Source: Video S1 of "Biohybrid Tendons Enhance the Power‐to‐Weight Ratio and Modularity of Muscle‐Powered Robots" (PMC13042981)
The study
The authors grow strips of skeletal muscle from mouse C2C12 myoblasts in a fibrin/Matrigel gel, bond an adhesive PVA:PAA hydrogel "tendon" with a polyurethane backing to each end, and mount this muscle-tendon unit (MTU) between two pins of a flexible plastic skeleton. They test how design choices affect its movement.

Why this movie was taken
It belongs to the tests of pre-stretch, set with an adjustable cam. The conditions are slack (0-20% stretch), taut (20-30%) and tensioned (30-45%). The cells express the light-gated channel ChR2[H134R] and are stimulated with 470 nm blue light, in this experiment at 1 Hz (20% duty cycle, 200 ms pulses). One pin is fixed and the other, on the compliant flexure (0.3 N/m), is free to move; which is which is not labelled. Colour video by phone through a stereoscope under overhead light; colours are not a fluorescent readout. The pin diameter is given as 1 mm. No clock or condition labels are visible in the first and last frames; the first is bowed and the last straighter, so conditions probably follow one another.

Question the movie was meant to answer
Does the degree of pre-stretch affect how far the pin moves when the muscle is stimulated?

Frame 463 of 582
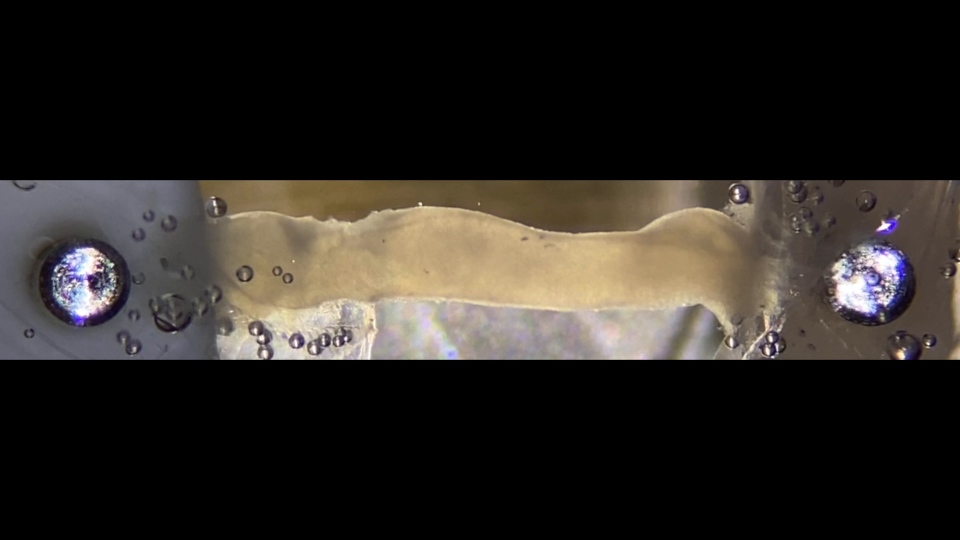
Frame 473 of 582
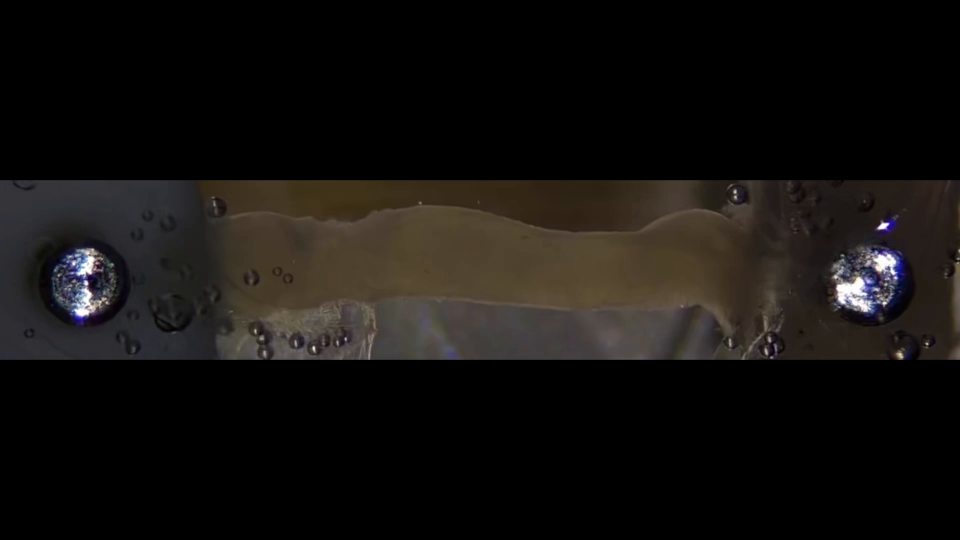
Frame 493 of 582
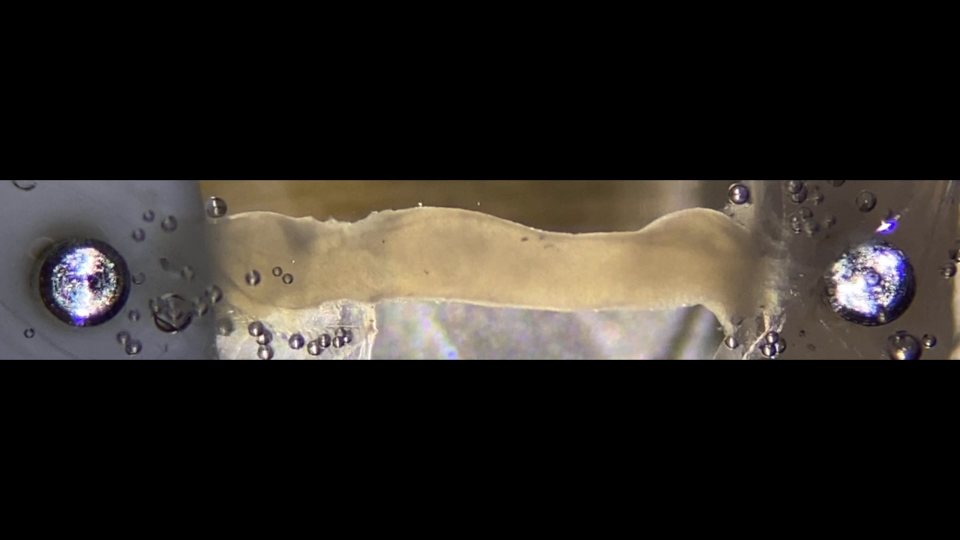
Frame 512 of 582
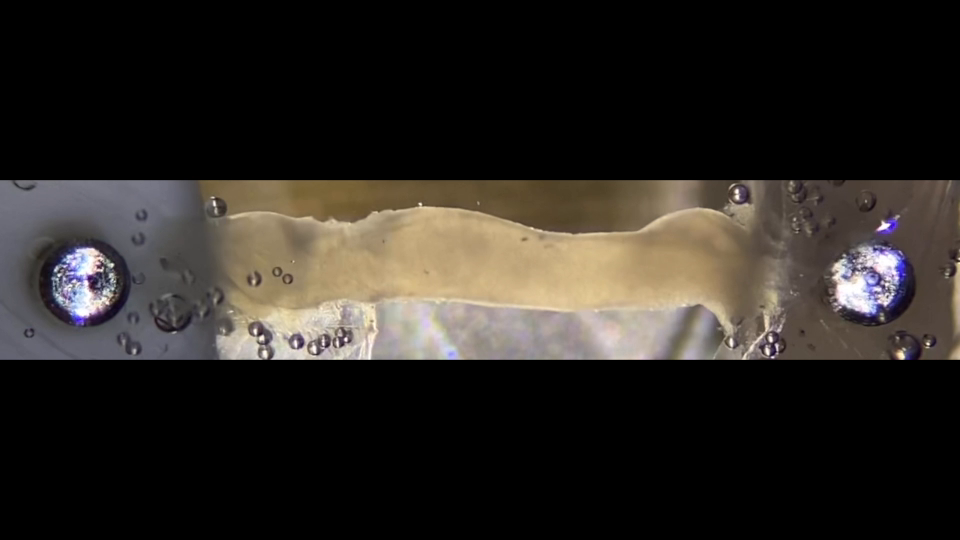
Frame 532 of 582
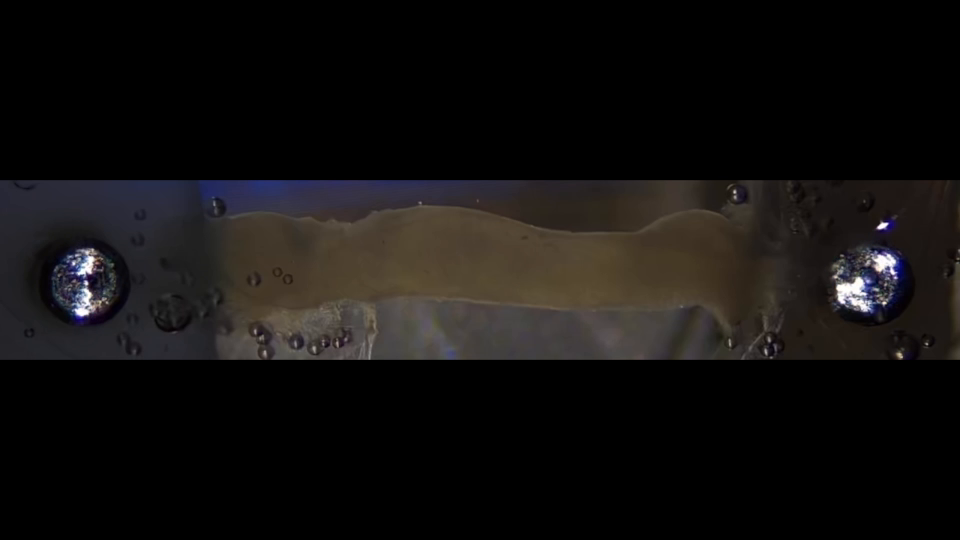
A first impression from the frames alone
Half of the taut muscle shows almost no net shortening. Seen: mid-strip marks stay within a few micrometres lengthwise, the opposite pin is still, and the 2.4 mm toward the moving tendon shortens by about 30 µm, a little over 1%. The half near the fixed tendon therefore has close to zero net strain. A pale ragged sheet lies along or under its lower edge, while the shortening half contains a waist and bulge. Inference: myotubes near the fixed end may be fewer, less aligned or less lit; or they contract but are stretched by the other half; or the pale sheet restrains them. If so, only about half the tissue produces useful stroke, which could help explain the small movement against so soft a spring.

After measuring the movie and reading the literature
One short stretch of the muscle shortens most
In the one lab-grown muscle strip measured, most of the shortening in all five twitches came from about a quarter of its length towards the moving pin, while the part beside the fixed artificial tendon's sheet-like end showed little or no average shortening.

The cause could not be tested here: the movie has no local illumination, no staining, and no view of the tendon bond. What can be tested is where one strip shortens.

If the strip were uniform and free, each point would move toward the fixed end in proportion to its distance from it. It does not. I compared the first white-lit frame after each of five pulses with rest. In 5 of 5 pulses the 1.3 mm between 535 and 655 px shortened (mean 1.3%, while already relaxing), giving 61-100% of the net shortening. The 2.2 mm between 295 and 495 px had zero mean change, though single pulses ranged from 0.5 px shortening to 0.35 px lengthening. The right end moved nearly as a block. At peak the moving pin travels 29 µm and the fixed pin is still.

Three measurements weaken this. A uniform-strain control was recovered at only two thirds of its size in the left half, and one pulse of five would alone fit it; the mean of five does not. Blue-lit frames cannot settle the left half at true peak. The strip also moves sideways by 17-30 µm, which may pass for local strain.

Video S2 shows what appears to be the same unit. It repeats the step and the rigid right end over four pulses, but cuts off the fixed end, and its middle band shows about 0.9% shortening left of the waist, more than in S1. No independent unit could be tested.

The pale sheet has an ordinary identity. It ends 3.2 mm from the fixed pin; the supplement's drawing puts the tendon tab's end at 3.5 mm, and a similar edge is seen in the slack part. Muscle bonded to a tendon about twenty times stiffer should not shorten. That is inference, and incomplete: tissue just past the sheet shortens little in S1, so weaker fibres remain possible. Uneven light looks unlikely but is judged only from reflected light.

The paper tracks only the moving pin, models the muscle as uniform, and plots no strain along it in the figures opened. It says nearly all the tissue does useful work; this unit is in tension with that. Its stroke is not smaller than the model predicts. The nearest work opened, PMC12266124, maps motion in a bioprinted muscle-tendon actuator without a lengthwise profile in the passages read. What is left as new is a measured profile in one unit; that anchored tissue shortens less is familiar.

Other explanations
1. Weaker or fewer myotubes on the left, including just beyond the sheet. For: low shortening of apparently free tissue in S1. Against: S2 shows more shortening there; no staining of this unit. About 40% as a contributor.

2. Uneven light. Against: in blue frames the red channel is about as bright at x=410-530 as at x=590, and lower at the right bulge; the still middle is lit. For: the left end (x=230-290) is dimmer, and in one part-lit frame (442) its green signal relative to white is about 0.5 against 0.9 in mid-strip; but the right end is equally dim. Reflected light is only a proxy. About 10%.

3. Left part contracts but is stretched by the other half. The load is about 9 µN (0.3 N/m x 29 µm), stretching a 24 N/m muscle by about 0.4 µm (inference), too little. About 7%.

4. Bending or out-of-plane lift read as lengthwise strain at the waist. Sideways motion is real and one top view cannot exclude it. About 30% as a partial contributor; it would not by itself hold the left part still.

5. Tracking or lighting artefact as the whole effect. Against: white-light frames, nulls below 0.1 px, artificial controls, the S2 step. For: imperfect sensitivity in the left half. About 5%.

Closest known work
Nearest opened: PMC12266124 (keyword passages). Bioprinted muscle with tendon-like anchors, pixel-wise optical flow during contraction, anchors stiffer than muscle. Same: motion mapped over a muscle-tendon actuator. Differs: quantifies direction-aligned motion and kinetic energy; no lengthwise strain profile in the passages read.

PMC13042981 (source, opened): pin motion only; says earlier designs spend tissue on anchoring.

PMC7351515 (abstract opening only): modelled non-uniform strain along muscle fibres. PMC13658790 (abstract opening only): co-design of muscle and scaffold; whether it maps local strain is unknown.

Left as new: a measured lengthwise profile in one adhesive-tendon unit, with a still part beside the fixed tendon's sheet. The principle that anchored tissue shortens less is not new.

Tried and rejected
Blue-frame windows inside the strip: saturated, low correlation, some ran away (8 px); used only for bubbles and pins.

Small-feature tracking: still left and moving right, but scatter up to 1 px, and upper-edge points at x about 622 read near 0 while lower ones read -1.3; replaced by the joint fit.

Edge-based thickening: edges move together, so mostly sideways bending; width gain about 1 px near the waist.

Slack condition: interior marks poorly correlated; ends move inward (left about +0.3 to +1.0, right about -1.4, pin about -0.9 px). No claim made.

S2 upper band: correlation mostly 0.5-0.7, not used; its middle band also has one outlier (-0.6, SD 1.8 px at main x about 717).

Two scripts returned nothing and were rerun smaller.

The idea that inactive tissue explains an unusually small stroke: not supported, because 29 µm is slightly above the model range of about 8-25 µm in Fig. 3F.

